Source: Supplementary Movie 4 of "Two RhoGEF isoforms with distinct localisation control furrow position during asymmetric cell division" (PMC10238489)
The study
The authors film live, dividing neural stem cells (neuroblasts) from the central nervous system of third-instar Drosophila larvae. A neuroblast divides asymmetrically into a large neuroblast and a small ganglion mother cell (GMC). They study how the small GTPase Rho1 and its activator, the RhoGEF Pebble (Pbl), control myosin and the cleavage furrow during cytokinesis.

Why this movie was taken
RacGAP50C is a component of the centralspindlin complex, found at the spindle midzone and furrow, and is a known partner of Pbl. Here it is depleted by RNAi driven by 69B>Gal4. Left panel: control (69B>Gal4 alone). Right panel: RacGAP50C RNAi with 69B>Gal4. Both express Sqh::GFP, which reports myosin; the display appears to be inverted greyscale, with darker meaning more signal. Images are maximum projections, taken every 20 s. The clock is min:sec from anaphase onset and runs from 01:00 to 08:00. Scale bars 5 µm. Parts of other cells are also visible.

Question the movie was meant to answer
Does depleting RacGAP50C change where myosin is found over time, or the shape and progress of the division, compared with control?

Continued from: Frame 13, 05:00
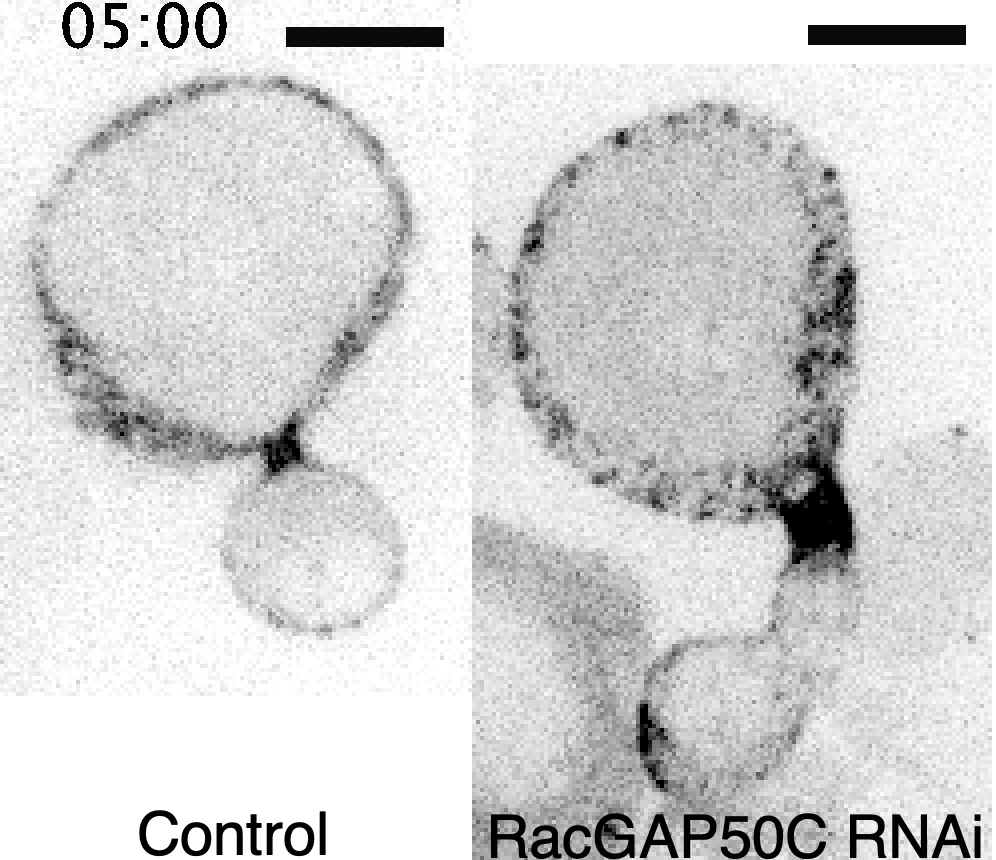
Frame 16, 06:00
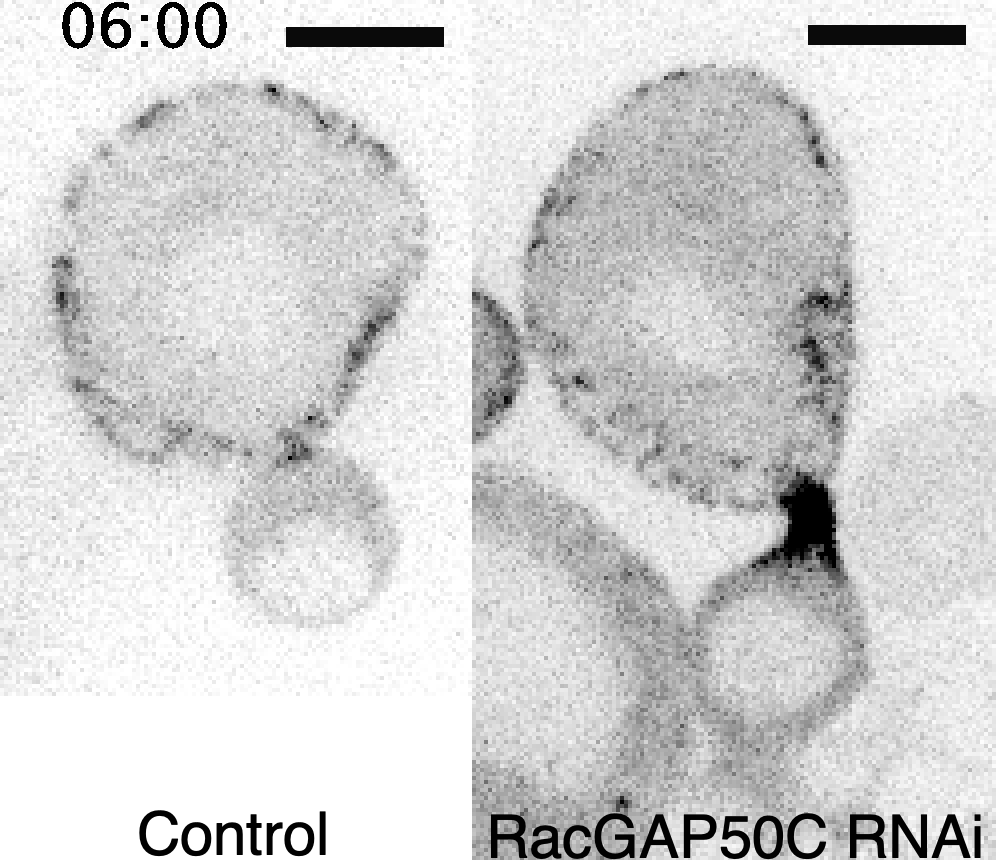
Both neuroblasts are now leaving mitosis and releasing myosin from their cortex. Pale centres, probably re-forming nuclei, are visible from about 05:20 in both neuroblasts and clear in all four daughters by 06:00, while cortical myosin thins to patches and the cytoplasmic signal rises by about a third. In other fly neuroblasts cortical myosin persists until the nuclear envelope re-forms and Pbl is sequestered in the nucleus (PMC5569077); the timing here fits, though Pbl is not labelled.

The control knot is dense at 05:20 but drops to a faint patch at 05:40 and stays faint at 06:00, with the neck closed. Other work finds that the midbody keeps its myosin when the cortex loses it (PMC5569077), so the remnant has more likely left the imaged volume than been dismantled in 20 s.

In the depleted cell, clumps persist on the outer flank but the nuclei follow a similar schedule, so only its furrow lags. The plug stays dense and narrows from about 2 to 1.6 µm, so it is probably still contracting. The long neck beyond it is absorbed as the bud straightens and rounds up to roughly control GMC size, with myosin spreading onto its near shoulder. Completion remains unproven.

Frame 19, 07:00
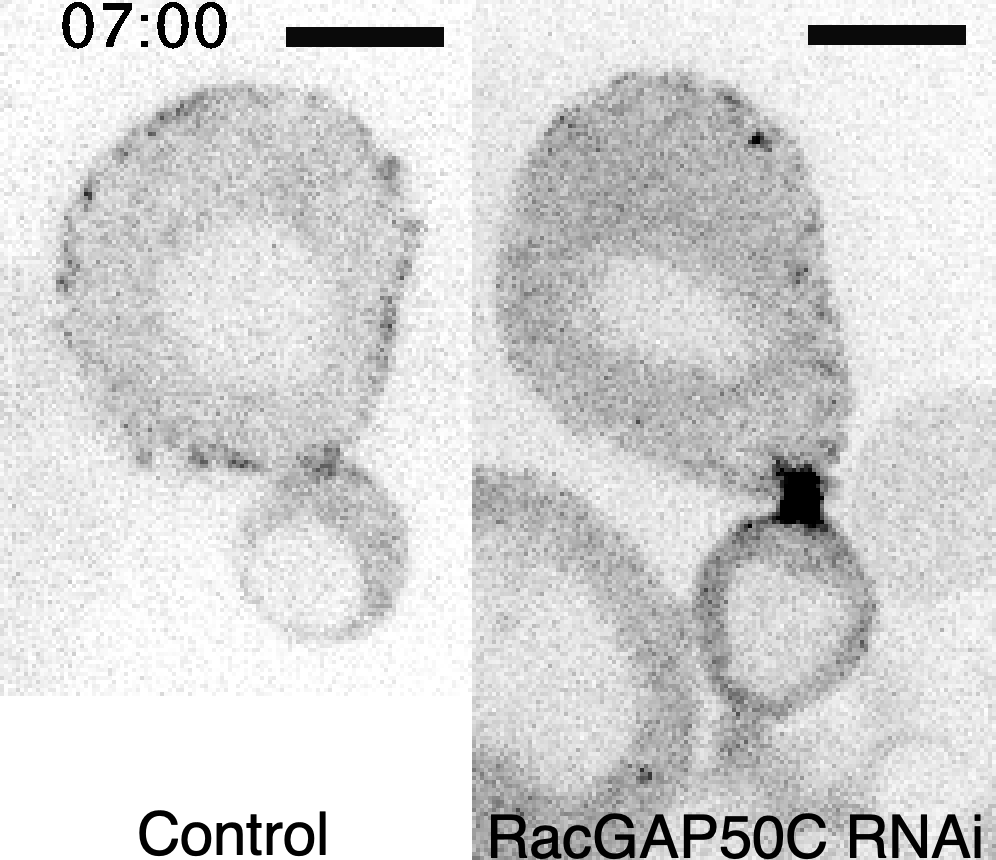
The depleted neuroblast now shuts down myosin almost everywhere except at its furrow. The clumps along its outer flank shrink to sparse dots by 07:00, so the outward spread was transient and cortical relaxation still works. The plug, however, stays intensely dense and compacts: it narrows from about 1.6 to 1.4 µm and shortens from about 2.6 to 1.9 µm as its extensions onto the GMC shoulder withdraw. The network is probably still contracting slowly, drawing the bud closer. The neuroblast remains tapered toward the neck.

The control shows only a weak, diffuse myosin patch at its closed neck, but its ring remnant may lie outside the imaged volume, so the contrast with the depleted plug cannot be read as a failure to disassemble. Clear nuclear areas sharpen in all four daughters. Cortical myosin is therefore lost in both cells while furrow myosin is retained in the depleted one, which is the normal pattern in wild-type neuroblasts, where the midbody stays labelled (PMC5569077). What differs here is the plug's size: it could be a bulky midbody, or a stalled, incompletely closed ring. The depleted GMC's darker rim may partly be cytoplasm squeezed around its large nucleus.

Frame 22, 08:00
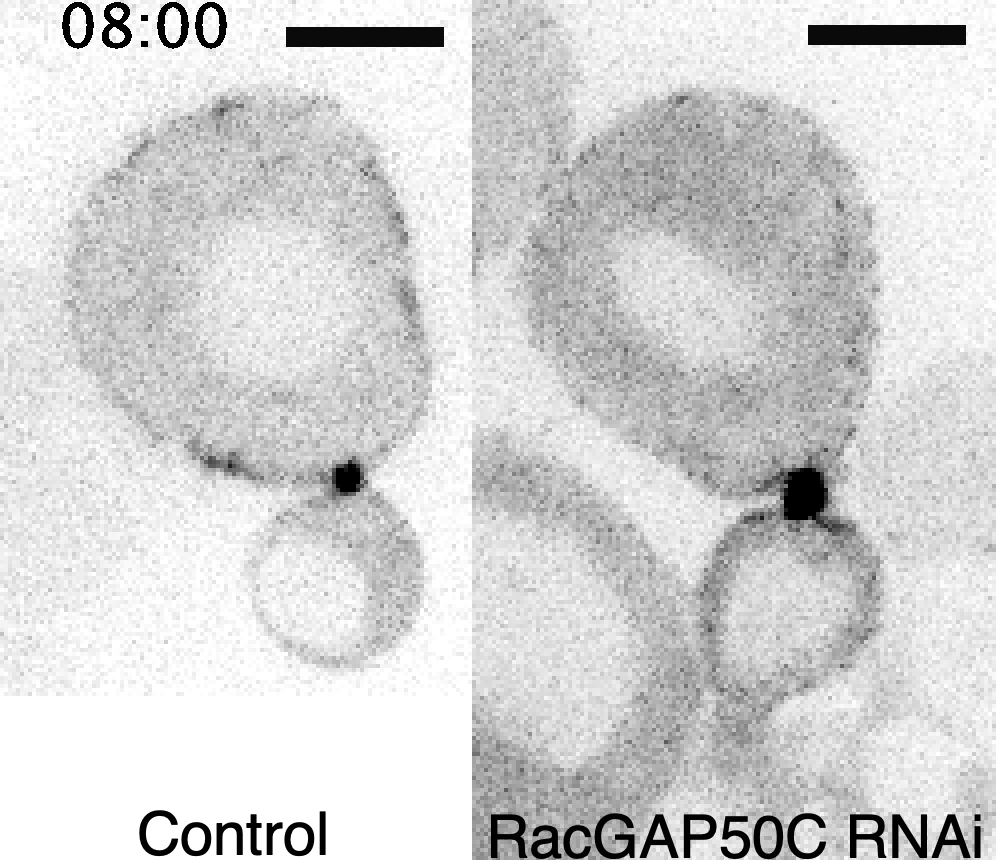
The control neuroblast again shows a dense myosin dot at its closed neck: weak at 07:20, it returns by 07:40 and is compact, about 0.9 µm wide, by 08:00. The ring remnant probably left the imaged volume and came back, although fresh myosin recruitment to the midbody region is possible. Both pairs therefore keep furrow myosin, as expected of a midbody, and its persistence does not show that the depleted cell fails to shut off Rho1.

The depleted cell's plug condenses further into a rounder mass, about 1.3 by 1.7 µm, still larger than the control's. Its neuroblast loses the taper and rounds over the neck, bringing the daughters closer, though a shift in the imaged volume around 07:40 exaggerates this. Cortical myosin stays low in both neuroblasts. In this pair, RacGAP50C depletion leaves polarisation and unequal daughter size largely intact but delays and broadens ring focusing. That agrees with earlier RNAi of the same gene, tumbleweed, in which neuroblasts constricted slowly but completely (PMC4544045). Neither cell shows abscission.

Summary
The dividing neuroblast uses cortical myosin II to set where its surface yields and where it pinches. In both cells, the apical cortex loses Sqh::GFP first (01:00–01:40) and swells. The basal cortex clears next, by about 02:00 in the control and 02:20 in the RacGAP50C-depleted cell. The remaining flank belt, biased basally, probably squeezes cytoplasm toward the relaxed poles.

The control belt bends into a furrow by 02:20; its sides are about 2.4 µm across at 04:00, merge into a compact knot by 04:20 and tighten to about 1.3 µm by 05:00. The depleted cell begins one-sided furrowing at about 02:40, shows a broad mesh from 03:20 and gathers it into a plug at 04:40–05:00, still about 2 µm wide. Myosin meanwhile spreads back over both neuroblast cortices, as coarser clumps in the depleted cell, then declines as cytoplasmic signal rises. Nuclear areas appear from about 05:00–05:20 and are clear by 06:00. At 08:00 both pairs remain joined at dense myosin foci, about 0.9 µm wide in the control and 1.3 by 1.7 µm in the depleted cell. The control focus vanished from about 05:40 to 07:20, probably by leaving the imaged volume.

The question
Partly answered: in this pair, depletion alters how myosin is arranged at the furrow and how furrowing proceeds, rather than whether myosin polarises or is recruited. Both cells clear their poles and enrich myosin laterally (01:00–02:20). At 02:20 the control has a neck, whereas the depleted cell has long, straight bands. At 03:20–03:40 its contractile zone is a broad mesh, and at 05:00 a wide plug above an elongated neck. It passes the same furrow widths roughly 40 s after the control at first, and later still near closure. By 08:00 it has two unequal daughters, so constriction was slowed, not abolished, as reported for RNAi of this gene before (PMC4544045). Stronger loss of centralspindlin abolished lateral enrichment (PMC5680339), so this knockdown may be partial. One cell per condition, unmeasured knockdown, different display levels, shifts in the imaged volume and no membrane or abscission marker limit the conclusion.

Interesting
1. Myosin spreads over the depleted neuroblast's cortex while its furrow is still a broad mesh (03:40–04:20). Spread during ingression is normal and comes from the ring (PMC5569077), but here it occurs without a tight ring, so ring compaction may not be needed. I am fairly sure of the spread; relative to cytoplasm it is not clearly stronger than in the control, though it peaks earlier, by about 04:20 instead of 05:00. Repeat the published photoconversion of furrow myosin in depleted cells, with a Rho1 activity sensor.

2. The depleted cell forms nuclear areas and loses cortical myosin on roughly the control's schedule or earlier, although its furrow lags (05:00–07:00). Mitotic exit may not wait for furrow closure; return of Pbl to the nucleus, known to end cortical myosin activity (PMC5569077), could relax the cortex while the furrow finishes. I am fairly confident of the timing in this pair. Film tagged Pbl and a nuclear-envelope marker together.

3. The depleted GMC recovers a rounded shape and near-control size after its long neck is absorbed (05:00–06:00). Furrow position may set daughter size even when constriction is diffuse, with surface tension restoring shape. This is tentative, because size comes from projections. Measure volumes in 3D and ablate the plug or neck cortex to test tension.

